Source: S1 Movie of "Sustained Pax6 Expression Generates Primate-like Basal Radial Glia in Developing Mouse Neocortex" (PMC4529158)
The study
The authors force continued expression of the transcription factor Pax6 in neuron-producing progenitors of the embryonic mouse neocortex and their progeny, and test what this does to basal progenitors, including basal radial glia (bRG: progenitors dividing away from the ventricular surface and bearing a basally and/or apically directed process).

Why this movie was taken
It is one of the live recordings used to follow single bRG and build lineage trees. Tamoxifen-treated heterozygous Tis21-CreERT2 embryos were electroporated at E13.5 with a Pax6-expressing plasmid; slices of dorsolateral telencephalon were imaged from E14.5. Grey signal is residual membrane-GFP from the plasmid (Cre removes the GFP cassette and turns on Pax6 and nuclear RFP; RFP is not shown). Single confocal optical sections, one panel, 21 min apart, 22.8 h in total; no printed clock or scale bar. Coloured arrows were added by the authors: yellow marks the followed bRG, green and red any progeny. Orientation is not labelled.

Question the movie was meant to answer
What does the followed bRG do during the recording, and what becomes of any progeny?

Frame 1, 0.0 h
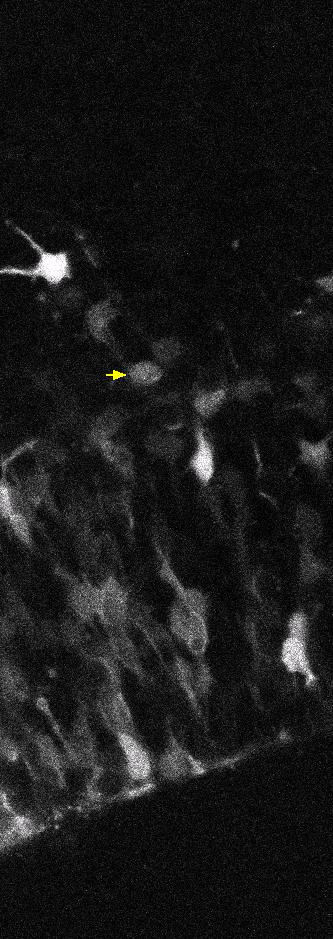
The developing neocortical wall is built around apical radial glia, whose bodies crowd the ventricular zone and whose apical endfeet line the ventricle. The sharp, labelled edge with elongated cells tapering onto it is almost certainly that ventricular surface, so the pial side lies opposite. In this epithelium nuclei normally move to the ventricle to divide, and some daughters leave to become basal progenitors or neurons. In mouse, most basal progenitors are known to be intermediate progenitors that divide once into two neurons; bRG, which keep a process and can self-renew, are rare. Here Cre, active in Tis21-expressing neurogenic progenitors, sustains Pax6, which is normally downregulated as cells become intermediate progenitors. The recording asks whether such a cell still behaves as a progenitor and what its daughters become.

At the start, the followed bRG sits well basal to the ventricle, above the dense radial cells and probably in the subventricular or intermediate zone. Its body is compact and oval with no clear process in this optical section, so its bRG identity can't be confirmed from this frame; a process may be out of plane, or the cell may be rounding toward mitosis. Its membrane-GFP is modest, as expected for residual protein after recombination, while a much brighter neighbour extends several processes, like a multipolar migrating cell.

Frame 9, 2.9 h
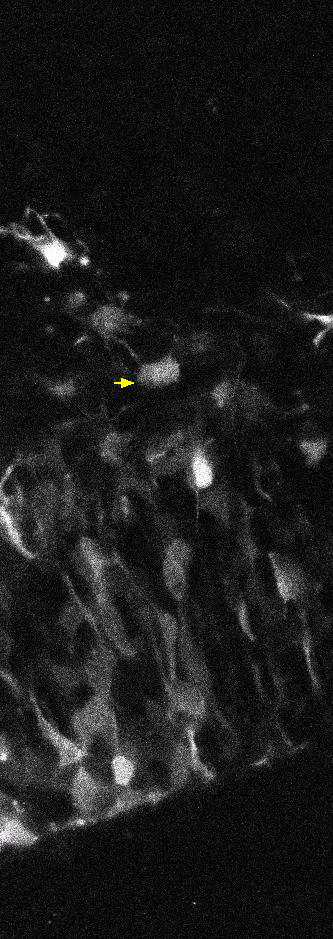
The followed cell now shows the feature that makes it a bRG: a thin process running obliquely from its body in the basal direction, away from the ventricle. The process is faint by 0.4 h, where the authors mark it, clear from 1.1 to 1.8 h and still present at 2.9 h. This resolves my earlier doubt; it was probably out of plane at the start. Its far end is lost near a neighbouring cell, so contact with the pia can't be judged. The body stretches toward a spindle shape, then becomes broader and blockier by 2.9 h, with no division. That could be early rounding for mitosis, or the body moving more fully into the optical section.

At the ventricle, a brightly labelled cell rounds up by 1.1 h, then becomes smaller and oval. Apical mitosis is plausible, with a sister out of plane, but I see no cleavage.

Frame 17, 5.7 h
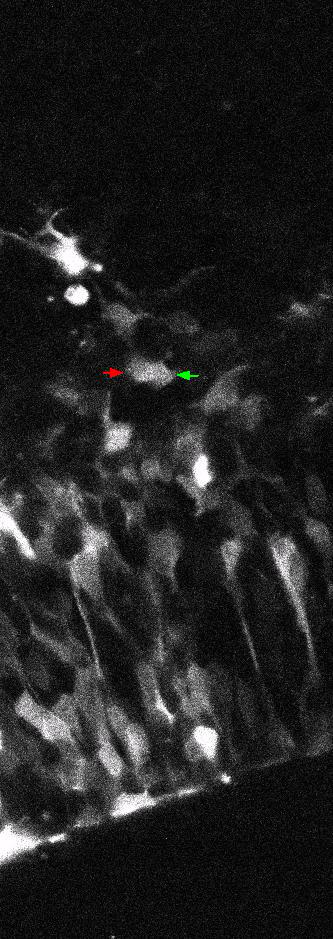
The followed bRG divides, confirming that this Pax6-sustaining cell is still cycling. Its blocky shape at 2.9 h was probably early mitotic rounding. The cell still bears its basal process at 3.2 h, is a smooth sphere by 3.9 h, and stays one until 4.3 h; by 4.6 h two similar-sized daughters are separated by a furrow. Rounding probably reflects cortical actomyosin tension giving the spindle space. A stump of the process still meets the sphere at 3.9 h and is unresolved at 4.3 to 4.6 h; at 5.0 h a thin strand leaves the red-marked daughter along the same course. The process therefore probably persisted through mitosis and went to that daughter, although the neighbour at the strand's far end could own it.

The daughters lie side by side, roughly parallel to the ventricle. The mother made no obvious fast jump before cleavage. The green-marked daughter shows only a short basal point from 5.3 h, and by 5.7 h the daughters have flattened against each other and the strand is faint, so their fates remain open.

The bright apical cell stays a single body while it can be followed, but its profile had shrunk by about 40% between 1.1 and 2.9 h, as expected if a sister lay out of plane, so apical mitosis remains plausible.

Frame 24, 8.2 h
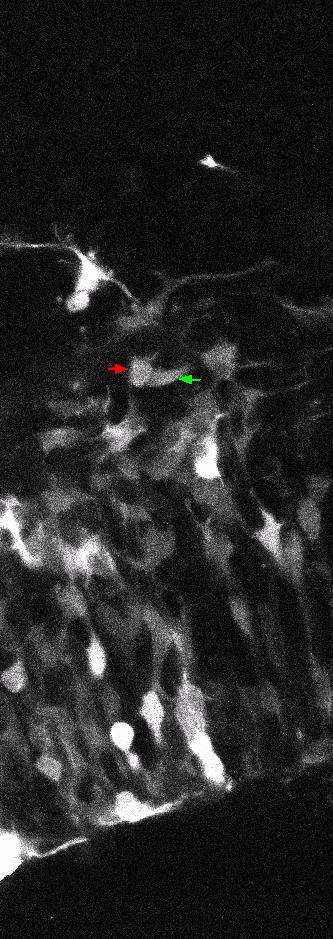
The two daughters stay together as a pair for most of this interval, then begin to differ in shape, with no sign of either dividing again. From 6.1 to 7.5 h they form one compact mass whose shared border is hard to resolve; short basal points at 6.1 h do not persist. By 7.8 h the mass lengthens, and by 8.2 h the red-marked daughter is compact and rounded while the green-marked one stretches away from it, tapering roughly parallel to the ventricle. This is probably post-mitotic re-spreading, with actin-driven protrusion and microtubules rebuilding polarity. Neither daughter shows a long basal process, so inheritance or regrowth of the mother's process remains unproven. The asymmetry may also be transient or partly out of plane, and doesn't yet separate progenitor from neuron.

Nearby, the bright multipolar cell extends a long process by 7.5 h that is shorter by 8.2 h, the exploratory behaviour typical of multipolar cells. The daughters, by contrast, have hardly migrated.

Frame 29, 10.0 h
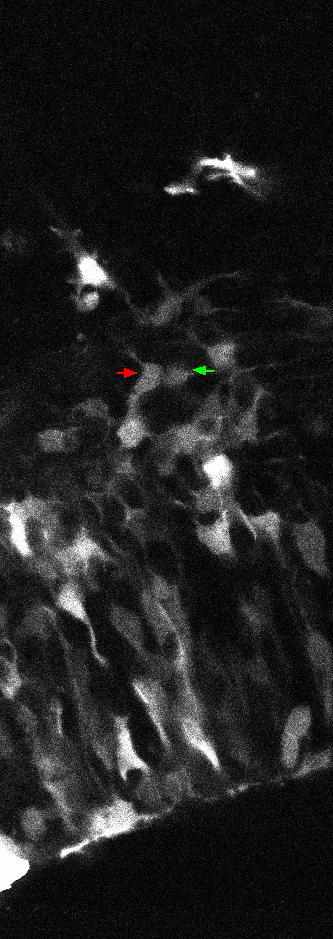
The two daughters loosen from each other and remodel separately, but neither divides nor clearly regains a long basal process. The red-marked daughter stays compact until about 9.3 h, then lengthens obliquely, and by 10.0 h it tapers apically toward a brighter neighbour. That taper could be a short new apical process or simply overlap with the neighbour. A faint thread on its basal side at 10.0 h needs confirming. The green-marked daughter shortens, with a dim gap between the sisters from 8.9 h, stretches again at 9.6 h and is a small oval by 10.0 h. Its earlier taper therefore looks like transient protrusion rather than settled polarity, and both fates stay open.

At the ventricle, an apical progenitor probably divides. A teardrop-shaped cell rests on the surface at 9.3 h, is broad at 9.6 h, and by 10.0 h is a waisted body stretched along the apicobasal axis, as if two daughters are parting with one above the other. Elsewhere in the ventricular zone, a labelled cell moves steadily basally, its apical process trailing, as in nuclear migration or delamination, and a rounded cell becomes a spindle by 9.3 h and forks apically by 10.0 h, probably cytoskeletal repolarization.

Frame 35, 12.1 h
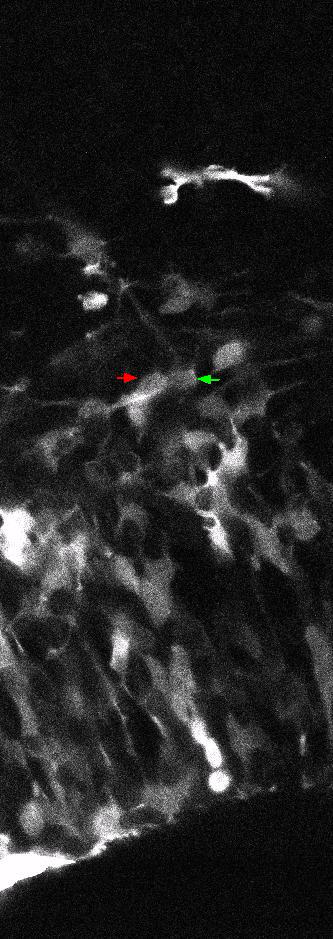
The green-marked daughter now shows the more progenitor-like shape: a long, thin process runs obliquely from its basal side, and the authors mark its course with arrowheads at 11.4 h. It is still visible at 12.1 h, after the bright multipolar cell at its far end has dimmed and broken into small pieces or left the plane, so it is unlikely to be just that cell's extension. Its oblique course recalls the mother's process, but just after mitosis a strand on that course came off the red-marked daughter, so regrowth by green is at least as likely as inheritance. The fibre favours a bRG-like identity but doesn't prove self-renewal.

The red-marked daughter stretches nearly parallel to the ventricle, with no basal process that I can assign to it. A neighbour has moved up against it, so the bright streak there may not be its own. Neither daughter divides.

At the ventricle, the waisted body resolves by 10.3 h into two similar-sized cells, one basal to the other, which supports an apical progenitor division; the more basal cell fades by 11.0 h, probably out of plane. The forked cell quickly loses its fork. Another bright cell swells apically, and a small sphere sits at its tip by 12.1 h, perhaps a fragment.

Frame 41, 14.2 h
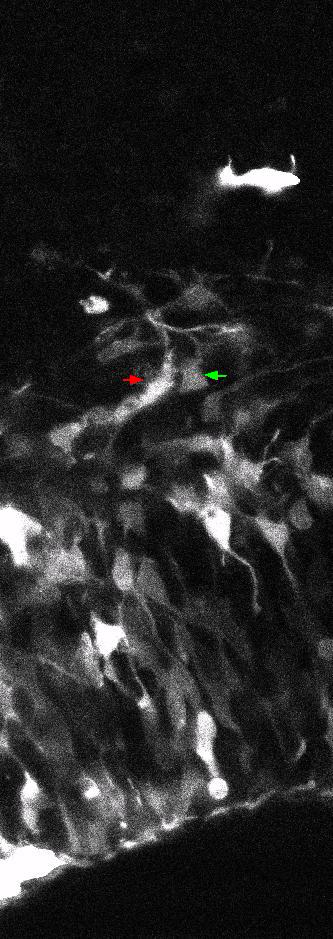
The two daughters remain neighbours and neither divides, but the cell processes around them are rebuilt. From 12.5 h a bright spindle-shaped cell at the red mark sprouts basally, and by 13.9 to 14.2 h it carries a stout process that forks into long arms, resembling the branched leading process of a migrating neuron. This cell is about half as bright again as the red-marked daughter was at 11.8 h, so it could be the neighbour that moved up against it, or the daughter coming more fully into the plane. The green-marked daughter is a paler, angular cell. From 12.8 h a second, curved process rises from its basal side and joins the overhead arms, and it is still there at 14.2 h. That process is probably green's, which would keep its bRG-like reading alive, but the arms now follow the oblique course assigned to green earlier, so ownership is uncertain. The bright cell may be climbing along green's fibre.

In the ventricular zone, a bright cell branches apically and then partly withdraws, while a subventricular cell grows a long apical process. The apical sphere persists for two hours as its cell shortens and re-extends, and is about two-thirds as wide as the mitotic bRG was. It is therefore too lasting and large for a transient bleb; a detached fragment is plausible.

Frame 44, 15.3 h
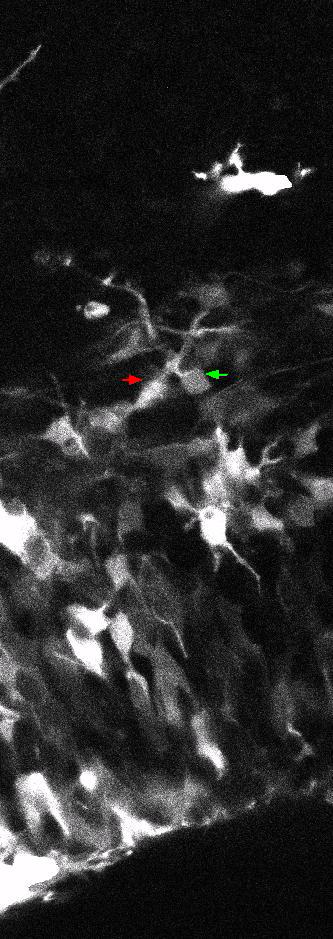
The two daughters still sit side by side without dividing, while the bright cell at the red mark reorganises its basal branches. Its stout upright process at 14.2 h gives way by 15.0 h to an oblique one on the green side, plus a short arm touching the green-marked cell. Such branch turnover resembles the leading-process exploration of migrating neurons, but its body hardly advances. A thick process appearing alongside by 15.3 h can't be securely joined to it. The green-marked daughter becomes smaller and rounder, with no long process I can assign to it, so its bRG-like identity weakens further.

In the ventricular zone, the bright branched cell thickens on one side, and by 15.3 h a separate-looking spindle with an apical process lies there. Soma movement into that branch, or a second cell entering the plane, fits better than division, since no rounding precedes it. Near the ventricle, the sphere lies off its cell's tip at 14.6 h and is gone by 15.0 h, consistent with a detached fragment.

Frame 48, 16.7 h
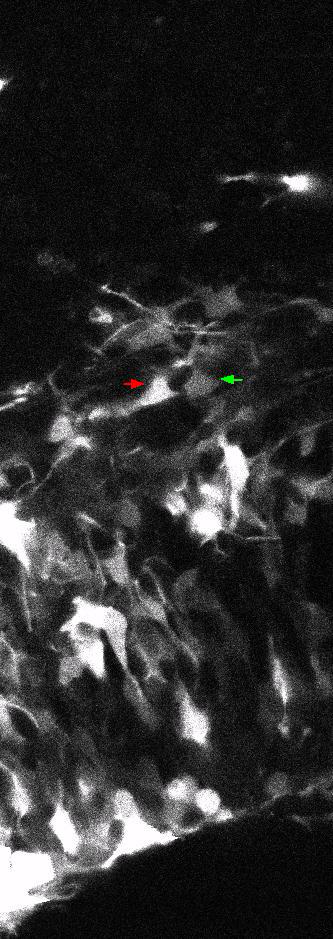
The two daughters stay side by side in interphase-like shapes, about 12 h after the bRG divided. The green-marked daughter broadens from rounded to angular, still with no long process I can assign to it. The bright cell at the red mark keeps its body in place and a trailing apical extension, while its basal branch arches over green by 16.4 h and is thinner by 16.7 h. It is therefore remodelling rather than advancing, and neither fate is settled.

Beside the ventricle, a small rounded body brightens from 15.7 h, and by 16.7 h two similar spheres lie there, along the ventricular surface. Division is doubtful: each is only about three-quarters as wide as the mitotic bRG was, the first does not shrink when the second appears, and no furrow is caught. A second rounded cell entering the plane, or bodies from a dying cell, fits better.

In the ventricular zone, the spindle that looked separate at 15.3 h joins the bright branched cell through a continuous arch from 15.7 h. This favours one cell shifting its contents into a branch, though two touching cells aren't excluded.

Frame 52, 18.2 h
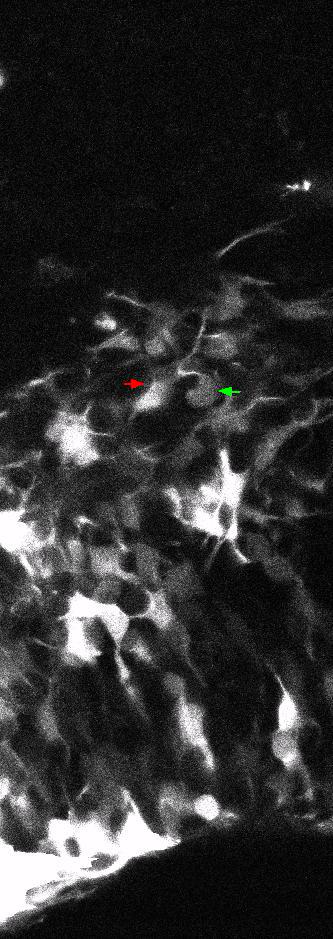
The two daughters remain undivided neighbours about 13.5 h after the bRG's mitosis, but the ownership of the basal process between them is again in question. At 17.1 to 17.5 h a long, stout process climbs from the gap between them towards a more basal cell. By 17.8 h it kinks and sends an arm across the green-marked cell, and by 18.2 h it hooks onto that cell's basal side while the red-marked body is paler and no longer clearly joined to it. The process may therefore be green's, reviving its bRG-like reading, though a neighbour's fibre draped over green would look similar.

At the ventricle, the two spheres part. One is lost by 17.8 h, leaving only the dim, elongated cell it had lain against, while the other stays round through 18.2 h. Post-mitotic daughters usually re-spread sooner, so this again argues against a sister pair.

The bright arched ventricular-zone cell keeps both lobes joined, favouring a single cell.

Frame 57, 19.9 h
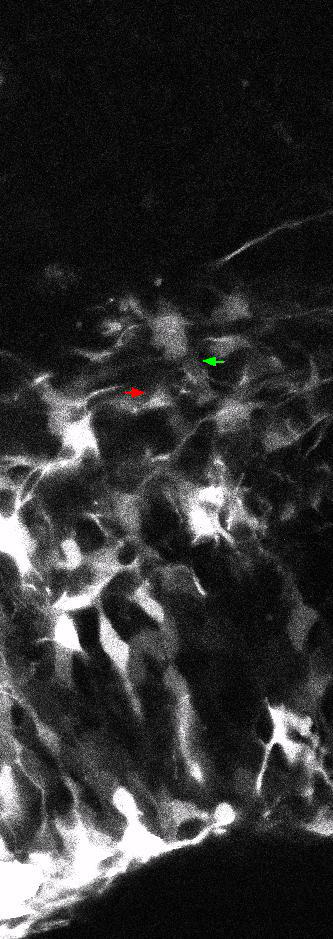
The green-marked daughter now moves basally, leaving its sister behind, about 15 h after the bRG's division and with no second mitosis. Its basal process straightens over its body at 18.5 h, when a bright bar still links it towards the red-marked body, and joins a tapered apex by 18.9 h with that bar gone, so the process is probably its own. The body elongates along that path at 19.2 h and advances by 19.9 h, when it is narrow and dim. This looks like somal translocation, probably actomyosin- and microtubule-driven, but both bRG and migrating neurons move this way. The red-marked daughter stays put and fades, probably partly leaving the plane, so its fate is no clearer.

In the ventricular zone, the bright arch resolves by 19.9 h into a wedge and a spindle with an apical process beneath a thin strand. My single-cell reading now looks doubtful; touching cells fit better.

At the ventricle, several clearly unequal spheres cluster at 18.9 to 19.2 h, then one bright sphere remains. Fragments of such different sizes fit blebbing or cell death better than division.

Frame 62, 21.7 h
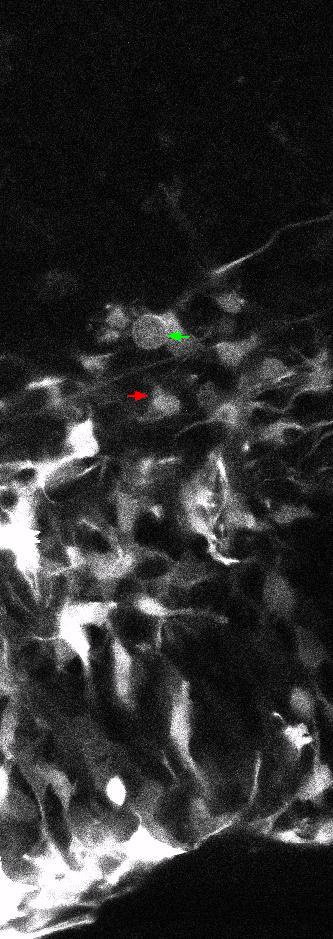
The green-marked daughter has probably rounded up for a second mitosis, about 17 h after the bRG divided. It climbs basally until about 20.7 h and becomes hard to separate from a pale cell already sitting there. At 21.0 h that mass is broad and irregular, but by 21.4 h two bodies resolve at the green mark: a smooth sphere with a distinct membrane rim, sharper by 21.7 h and about as wide as the mother was in mitosis, and a brighter wedge-shaped cell pressed against it, from which a basal process emerges by 21.7 h. Cortical actomyosin tension probably drives the rounding, as in the mother. Division after basal movement would argue against a neuron and for a cycling progenitor, but no cleavage is visible. The tracked cell could also be the wedge, with the pale neighbour as the sphere.

The red-marked daughter returns as a compact, angular, undivided cell, so its fading at 19.9 h was probably loss from the plane; the sisters are now well apart.

In the ventricular zone, the spindle beside the wedge-shaped cell there shortens and re-elongates independently, supporting two cells. Nearby, another bright cell extends thin sideways and apical processes by 21.4 h, probably exploratory protrusions.

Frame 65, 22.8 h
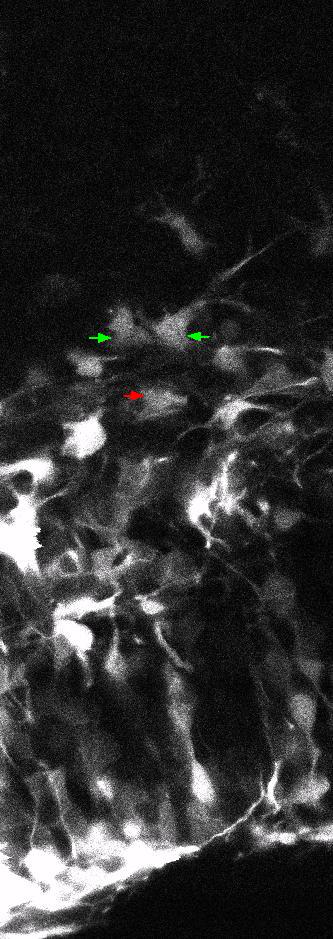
The green-marked daughter has probably completed a second division, about 17.5 h after the bRG's own, but the movie leaves the identity of its progeny uncertain. The mitotic sphere is gone by 22.1 h, and the authors mark two cells flanking its place, roughly parallel to the ventricle, as its progeny. No furrow is caught. One mark falls on the bright wedge-shaped cell that already lay against the sphere, and the other on a dim, flattened body beside a small cell that was also there before, so the pairing rests largely on the authors' tracking. Both bodies are angular by 22.8 h. The brighter one bears an oblique basal process to the end, but that process was already emerging from the wedge at 21.7 h, so it says little about unequal inheritance.

The red-marked daughter remains undivided and lengthens roughly parallel to the ventricle. The bRG thus probably yields three cells by the end: one daughter proliferated, the other did not within the recording. Final fates need markers, and one lineage can't isolate Pax6's effect.

In the ventricular zone, an elongated cell shifts its bulging soma apically, fastest after 22.4 h, trailing a basal process. This fits pre-mitotic nuclear migration, probably motor-driven.

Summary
In the developing neocortex, radial glia divide at the ventricle and supply progenitors that divide farther basally. The movie follows one such progenitor, in which Cre should be sustaining Pax6. At 0.0 h its body lies well basal to the ventricle, and a thin basal process is clear by 1.1 to 1.8 h. It rounds by 3.9 h and divides by 4.6 h into two similar-sized daughters, roughly parallel to the ventricle; at 5.0 h a strand on the mother's course leaves the red-marked daughter. The daughters stay together until about 8 h, then reshape separately (8.2 h). From 11 to 18 h, processes around them branch and turn over (14.2, 18.2 h), and their ownership is often unclear, although a fibre reaches the green-marked daughter at 11.4 to 14.2 h. That daughter joins a basal process by 18.9 h, moves basally until about 20.7 h and probably rounds at 21.4 h; the sphere is gone by 22.1 h, when the authors mark two progeny. The red-marked daughter stays behind, undivided. Meanwhile an apical progenitor probably divides at the ventricle (9.6 to 10.3 h), and other ventricular-zone cells shift their somata and remodel their processes.

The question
The bRG divides once, and one daughter probably divides again about 17.5 h later, while its sister does not divide during the recording. The followed cell therefore probably produces three cells, and at least one daughter remains proliferative. The movie answers this partly. The first division is clear (3.9 to 4.6 h). The second rests on a sphere as wide as the mother's (21.4 to 21.7 h), its loss by 22.1 h and the authors' tracking: no furrow is caught, and a wedge-shaped cell and a small cell beside the sphere were there before it vanished. The timing is reasonable, since in the companion recording of another Pax6-sustaining bRG the two daughters divide about 15 and 17 h after their mother. Self-renewal as bRG is plausible but unproven, because the basal process at 22.8 h may be the neighbour's. The red-marked daughter could be a neuron, a quiescent cell or a slower-cycling progenitor, and a brighter neighbour may be confused with it from 12 h. Without a control, Pax6's effect can't be judged.

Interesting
1. The green-marked daughter moves basally (18.9 to 20.7 h) shortly before it probably divides, whereas its mother made no obvious jump. This could resemble mitotic somal translocation, the rapid myosin II-dependent basal movement of bRG just before cytokinesis (PMC6710321), although the movement looks slower and earlier. I am moderately sure of the movement up to 19.9 h and less sure of the link. Faster volumetric imaging with a centrosome marker and acute myosin II inhibition would test it.

2. The basal process does not simply predict which sister divides. Just after mitosis a strand on the mother's course comes off the red-marked daughter, which does not divide again, whereas the green-marked daughter gains a basal process hours later and probably divides. Regrowing or holding a process might matter more than inheriting it. Confidence is low, because ownership was often ambiguous. Sparse labelling, laser cutting of the process and post-imaging staining for Sox2, Tbr2 and neuronal markers would test it.

3. Near the ventricle, a sphere stays at one cell's tip from 12.1 h, lies off it at 14.6 h and is gone by 15.0 h; unequal spheres cluster there again at 18.9 h. At about two-thirds of the mitotic bRG's diameter, the first looks too large for a shed apical tip, and apical abscission, known from chick, had not been reported in mouse brain (PMC7892903). A dying or separate cell seems likelier. Confidence is low. Volumetric imaging with ZO-1 and caspase reporters would distinguish these.

